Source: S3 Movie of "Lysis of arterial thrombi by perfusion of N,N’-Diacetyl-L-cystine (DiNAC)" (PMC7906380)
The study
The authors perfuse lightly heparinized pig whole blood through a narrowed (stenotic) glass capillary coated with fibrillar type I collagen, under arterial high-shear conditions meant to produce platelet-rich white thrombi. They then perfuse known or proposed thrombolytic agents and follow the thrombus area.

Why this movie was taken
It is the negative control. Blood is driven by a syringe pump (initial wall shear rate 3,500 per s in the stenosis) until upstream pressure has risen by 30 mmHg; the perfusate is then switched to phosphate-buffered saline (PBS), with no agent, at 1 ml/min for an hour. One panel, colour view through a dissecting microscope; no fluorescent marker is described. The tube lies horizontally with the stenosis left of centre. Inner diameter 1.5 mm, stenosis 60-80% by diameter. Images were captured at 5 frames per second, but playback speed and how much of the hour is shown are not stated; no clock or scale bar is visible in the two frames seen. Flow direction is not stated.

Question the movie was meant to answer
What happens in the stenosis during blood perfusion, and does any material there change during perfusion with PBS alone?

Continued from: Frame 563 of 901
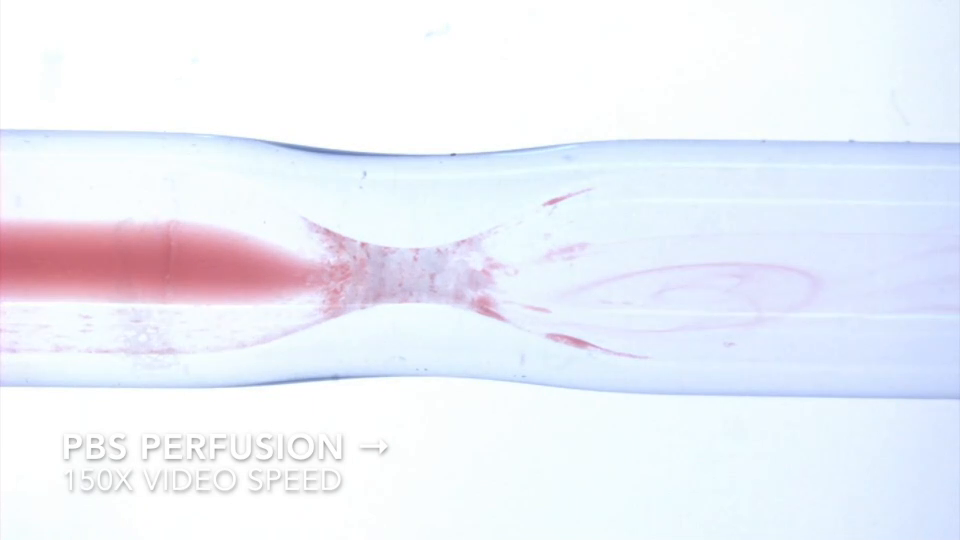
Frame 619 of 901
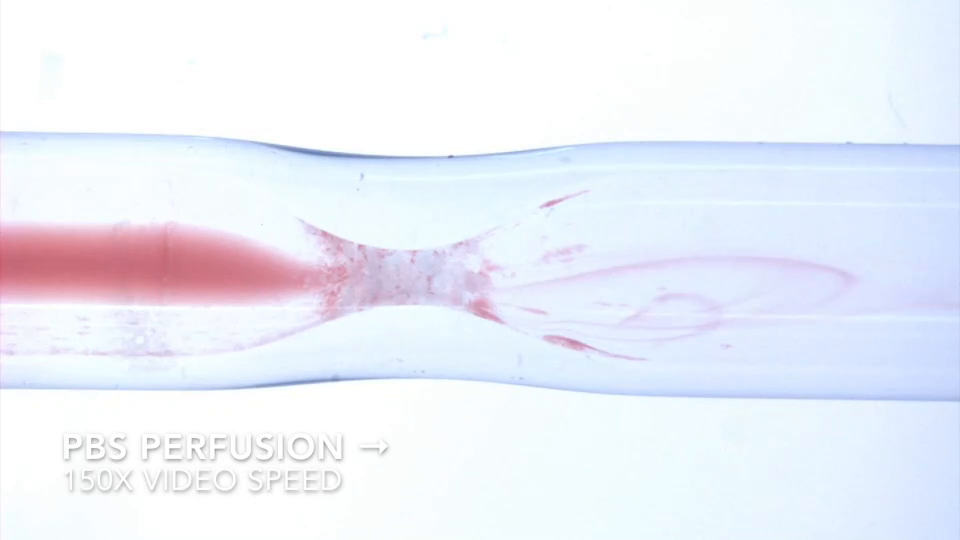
The platelet-rich clot keeps its outline and mottling through nearly five more minutes of PBS, if playback is near 30 frames per second, and no substantial piece is seen leaving. Its existing bonds still hold without fresh platelets, though slow loss of single cells could be missed.

Beyond it, the red-cell ellipse collapses into a short hook and tangle. A long upper loop and a short lower one then appear together, and by the end a long, dense loop lies beside a small one. The recurrence of both at once supports several coexisting recirculating streamlines, with uneven release from the upstream pool determining which are marked.

The small fleck near the lower wall has not moved, as expected for an attached deposit. The crescents do not visibly change. The pool narrows slightly, and the short marks on the uncovered upstream wall keep their places but look paler than when first exposed. They may be losing a few red cells, although the brighter background weakens the comparison.

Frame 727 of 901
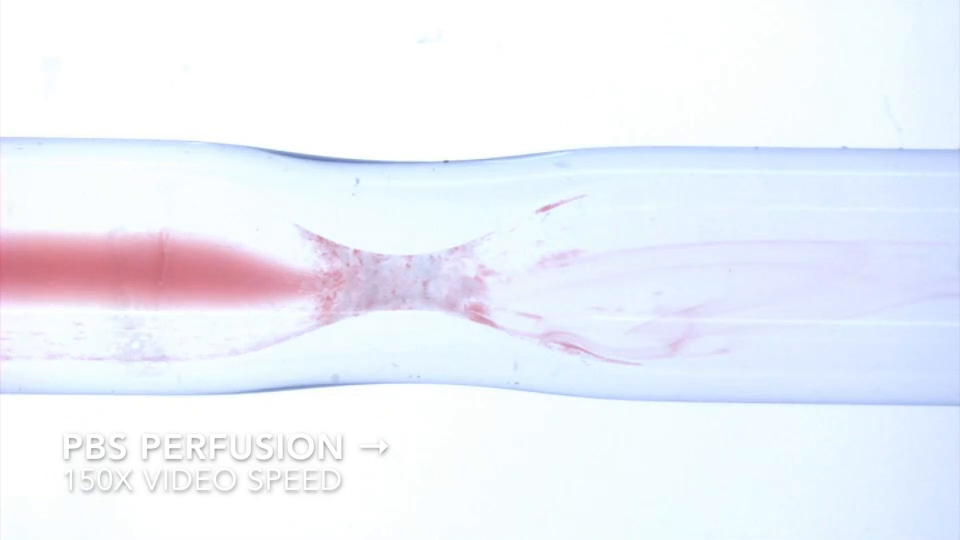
The platelet-rich clot still holds after roughly nine more minutes of PBS, if playback is near 30 frames per second, but the red cells held beyond it are beginning to give way. The lower crescent becomes patchy and pale, first at its upstream end, within the first third of the interval. The patchiness begins just before a dense burst of free red cells sweeps the lower wall, so the burst did not start it. Free cells later pass over the crescent and briefly darken it. Some of its plumes were therefore probably shed cells, perhaps because few platelets anchored them. The upper crescent changes little.

The long upper loop now stretches beyond the view, while a shorter hook keeps reforming below. Recirculation may have lengthened, or red cells may simply be marking a longer streamline.

Upstream, the pool narrows slightly and the wall marks stay fixed. The throat clot keeps its outline and no substantial piece is seen leaving, so platelet bonds there outlast this weaker red-cell retention, though slow loss of single platelets would not show.

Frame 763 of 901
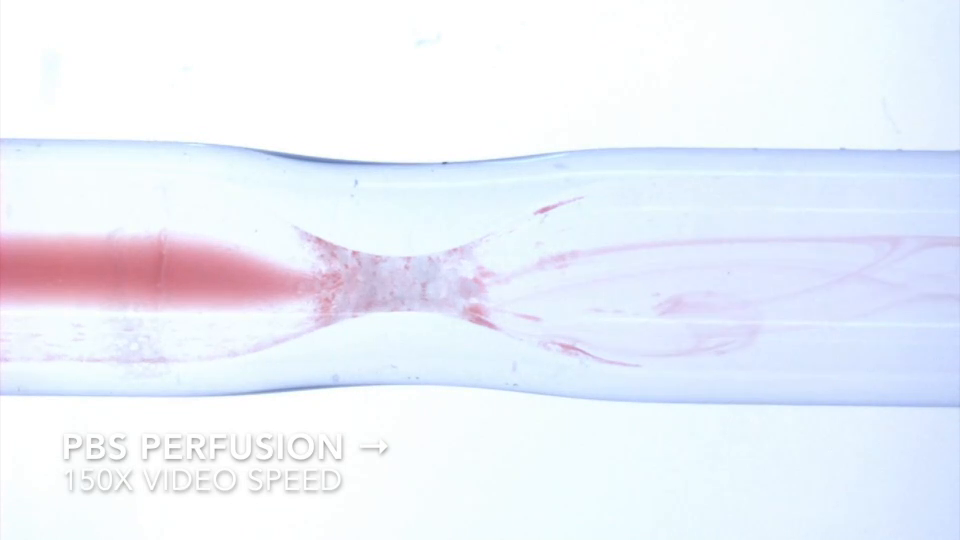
The platelet-rich clot keeps its outline and mottling through another three minutes or so of PBS, if playback is near 30 frames per second, and no substantial piece is seen leaving. Its existing bonds still hold, though slow loss of single platelets would not show.

The free red cells beyond it alternate between two patterns. A long upper loop with a ragged hook gives way to a compact oval, and both return in the same order before the cells fade and a branched long loop forms. This repetition suggests that release is less random than I described: probably slow pulses in pump flow, or a swaying jet, send cells from the upstream pool along recurring paths. A few minutes of sampled frames cannot establish a true period.

The lower crescent keeps losing red cells. When free cells are not passing over it, it looks shorter and patchier, with only about half of its earlier red-cell signal left. The upper crescent, upstream pool and wall marks barely change, so this loss is local to one deposit.

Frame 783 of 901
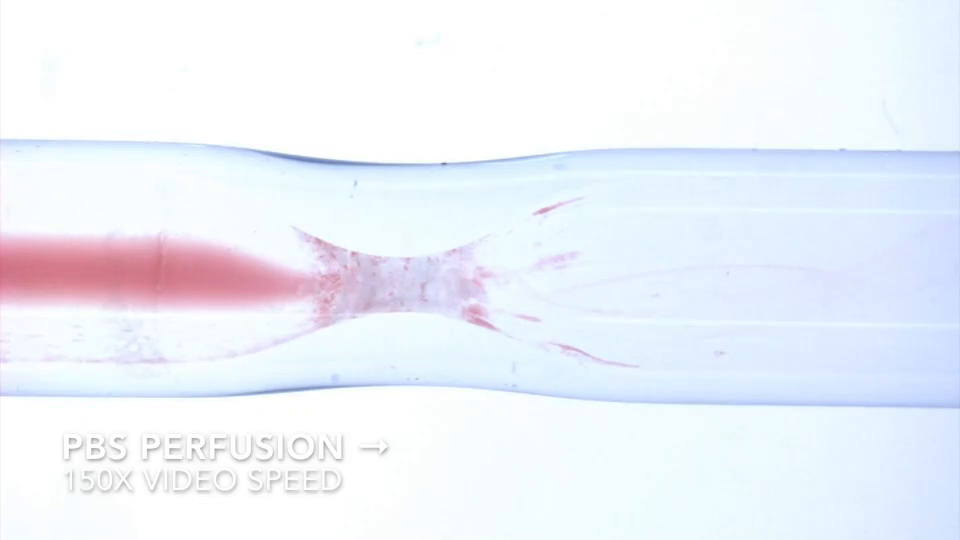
The platelet-rich clot holds for about another 100 s of PBS, if playback is near 30 frames per second, while fewer red cells pass through it. The long loops beyond the throat thin to a faint arch; a coil then forms briefly inside a long loop, followed by a thin line along the upper wall and weak threads. The upstream pool keeps its size and density, so the cells have not run out; PBS is probably lifting fewer of them from its surface for now. The brief return of an oval coil leaves open whether the pattern recurs regularly.

The clearing also separates held cells from passing ones. The short patches just beyond the outlet, the upper crescent and the fleck near the lower wall stay in place as the surrounding fluid clears, favouring attachment. The lower crescent does not fully hold: around the time of the coil it shrinks abruptly to a slender strand, losing about two-fifths of its remaining red-cell signal within about 20 s. Shear from the changing recirculation may have torn away its weakest cells. The clot's outline and mottling persist, and no substantial piece is seen leaving, though slow loss of single platelets would not show.

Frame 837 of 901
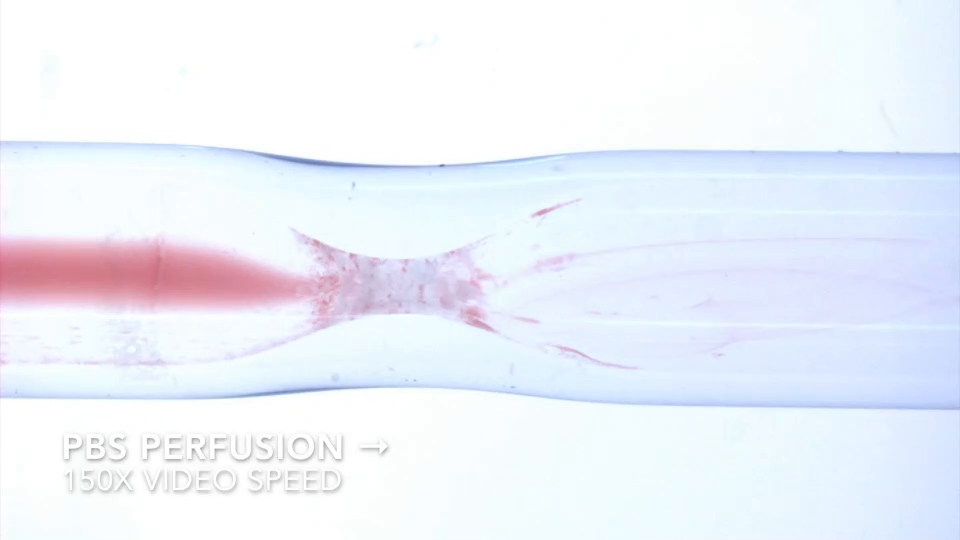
The platelet-rich clot resists roughly another four and a half minutes of PBS, if playback is near 30 frames per second. Its outline and individual red-cell patches stay in place, and no substantial piece is seen leaving. Platelet bonds and attachment to collagen probably still carry the load, although slow loss of single platelets would not show.

The drop in red-cell release was temporary: a faint arch returns mid-interval, the fluid nearly clears, and a long upper loop then forms around a fainter inner one. The upstream pool narrows at most marginally, so it remains a sufficient source. This supports intermittent lifting of settled cells into persistent recirculation, without requiring clot breakdown.

The fleck near the lower wall stays put but ends with a thin strand beside it. Passing cells are probably slowing there, though the fleck could be shedding a few. Both crescents persist without clear further loss.

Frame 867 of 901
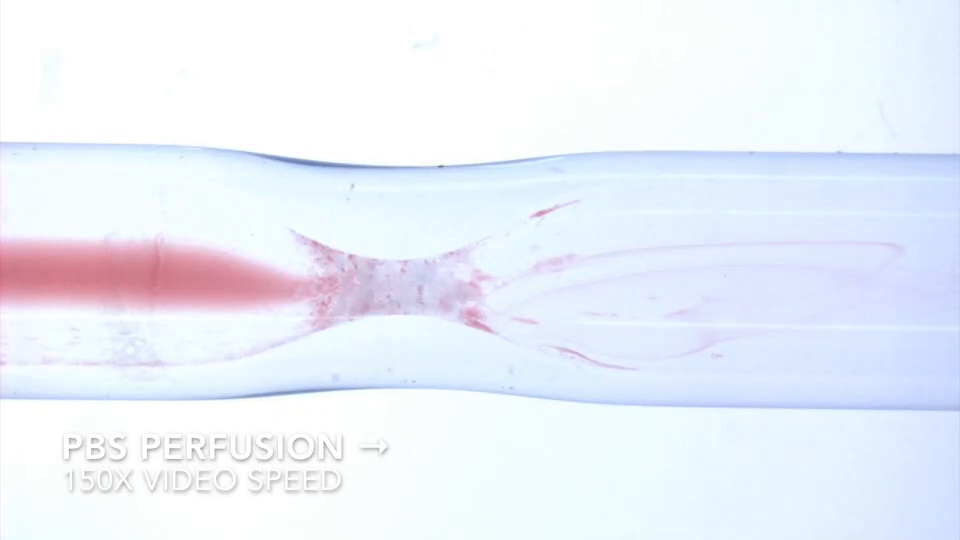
The platelet-rich clot holds through roughly another two and a half minutes of PBS, if playback is near 30 frames per second. Its outline and individual red-cell patches stay in place, and no substantial piece is seen leaving, so platelet bonds and collagen anchorage probably still carry the load. Slow loss of single platelets would not show.

Mainly the free red cells change. The fluid beyond the throat nearly clears around mid-interval, but a faint arch flickers on and off as this happens, at times with a denser strand at its downstream end. A long upper loop then forms around an inner one. At this flow rate, a pulse should cross the view between successive sampled frames, so its direction of travel cannot be read from the order. Intermittent pulses filling the same recirculation are enough. The upstream pool does not visibly shrink, as expected if each pulse lifts very few cells.

The strand beside the lower fleck washes away and another later passes near it while the fleck stays, favouring passing cells over shedding. The upper crescent persists, and the lower one remains as a thin strand.

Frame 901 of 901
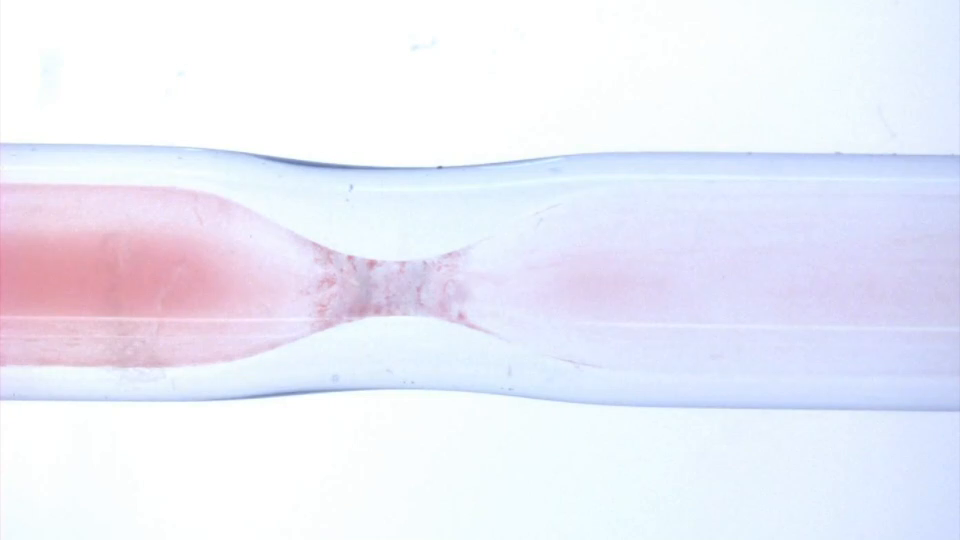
Red cells are abruptly redistributed, probably by air passing through the tube rather than by clot dissolution. A surge comes first: the upstream pool broadens and dense red-cell streams pour from the throat, yet the clot, both crescents and the lower fleck stay in place. Refractive inner edges then line the wide segments for about 30-40 s, if playback is near 30 frames per second, as gas over a thin liquid film would produce. Red cells are spread along the walls, and red-cell-rich fluid plugs the throat, held probably by surface tension. Liquid then refills the lumen with a dilute red-cell suspension, and a small round bubble downstream supports the reading of air.

Streaks leave the throat briefly after refilling; the cells then settle into blurred patches along the midline, even downstream, and no loops re-form. This supports my view of the pool as a settled layer and suggests that flow has become slow or stopped.

The platelet-rich clot still spans the throat, so its core outlasts the disturbance, but its edges look sparser and its red patches rearranged. The crescents fade to thin remnants, the patches beyond the outlet are gone, and the lower fleck leaves only a faint trace. Their attachment resisted the surge but probably not a passing meniscus, so this late loss should not be read as spontaneous lysis.

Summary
In high-shear work, VWF captures platelets on collagen and activated αIIbβ3 links them; those molecules are not visible here. Times assume 30 frames per second playback at the captioned 150×, about 5 s per frame; the PBS phase then lasts about an hour, as the study describes.

- Blood, about 0–10 min: After a clear start, platelets formed pale deposits in the throat that grew steadily to frame 109. A nearly white band crossed the throat for no more than about 20 s around frame 77, with no visible net loss afterwards.
- PBS, from about 11 to 72 min (frames 129–867): Loose red cells cleared, exposing a platelet-rich clot that kept its outline and mottling. A settled upstream red-cell pool narrowed to about a third of its starting width and fed shifting loops beyond the throat. From about frame 630, the lower of two red-cell crescents just downstream progressively lost about four-fifths of its signal, while the upper one held.
- End, about 72–75 min (frames 867–901): A surge, then probably air, passed through, scattering the pool and removing most of both crescents, while the clot core remained.

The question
During blood perfusion, a pale, probably platelet-rich clot forms in the stenosis (frames 11–109). During about an hour of PBS, it shows no visible dissolution or large detachment: after correction for drift, its projected area stays within about 2% from frame 239 to 867, and its pattern of patches stays recognisable. What changes is mainly red cells: the upstream pool, the downstream streaks and the lower crescent; short marks on the upstream wall also pale. Sparser clot edges at frame 901 follow the probable air passage, so they are not evidence of PBS-driven lysis.

The movie answers clearly for gross clot loss, but only partly for subtle change. Side-view imaging cannot show slow platelet loss or residual lumen size, and it is one run.

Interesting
1. Red-cell crescents beyond the throat. Recirculation may trap red cells where few platelets anchor them. The lower crescent thinned progressively under PBS, with one abrupt step near frame 781, while the throat clot and upper crescent held, suggesting weaker retention. I am confident of the loss, but only moderately of the cause. Label platelets, fibrin and red cells, section the crescents, and map flow with tracer beads.

2. The brief white band during blood flow. It may be a full-width platelet plug that broke loose within seconds as the pump raised pressure; a similarly brief band appears in the blood phase of the tPA run. Confidence is low to moderate: no fragment was seen leaving, and a gap in red-cell supply is possible. Use faster imaging, a downstream filter and pressure recording; then perfuse PBS at blood-phase shear stress, matching viscosity.

3. Deposits lost after probable air passage. The crescents survived the preceding surge but not the air, so a moving meniscus may pull off weakly held cells that liquid flow cannot, revealing layers of different adhesion strength. I am fairly confident of the loss, moderately of its cause. Pass controlled bubbles through matched clots, compare with liquid pulses, and count platelets and red cells in the effluent.

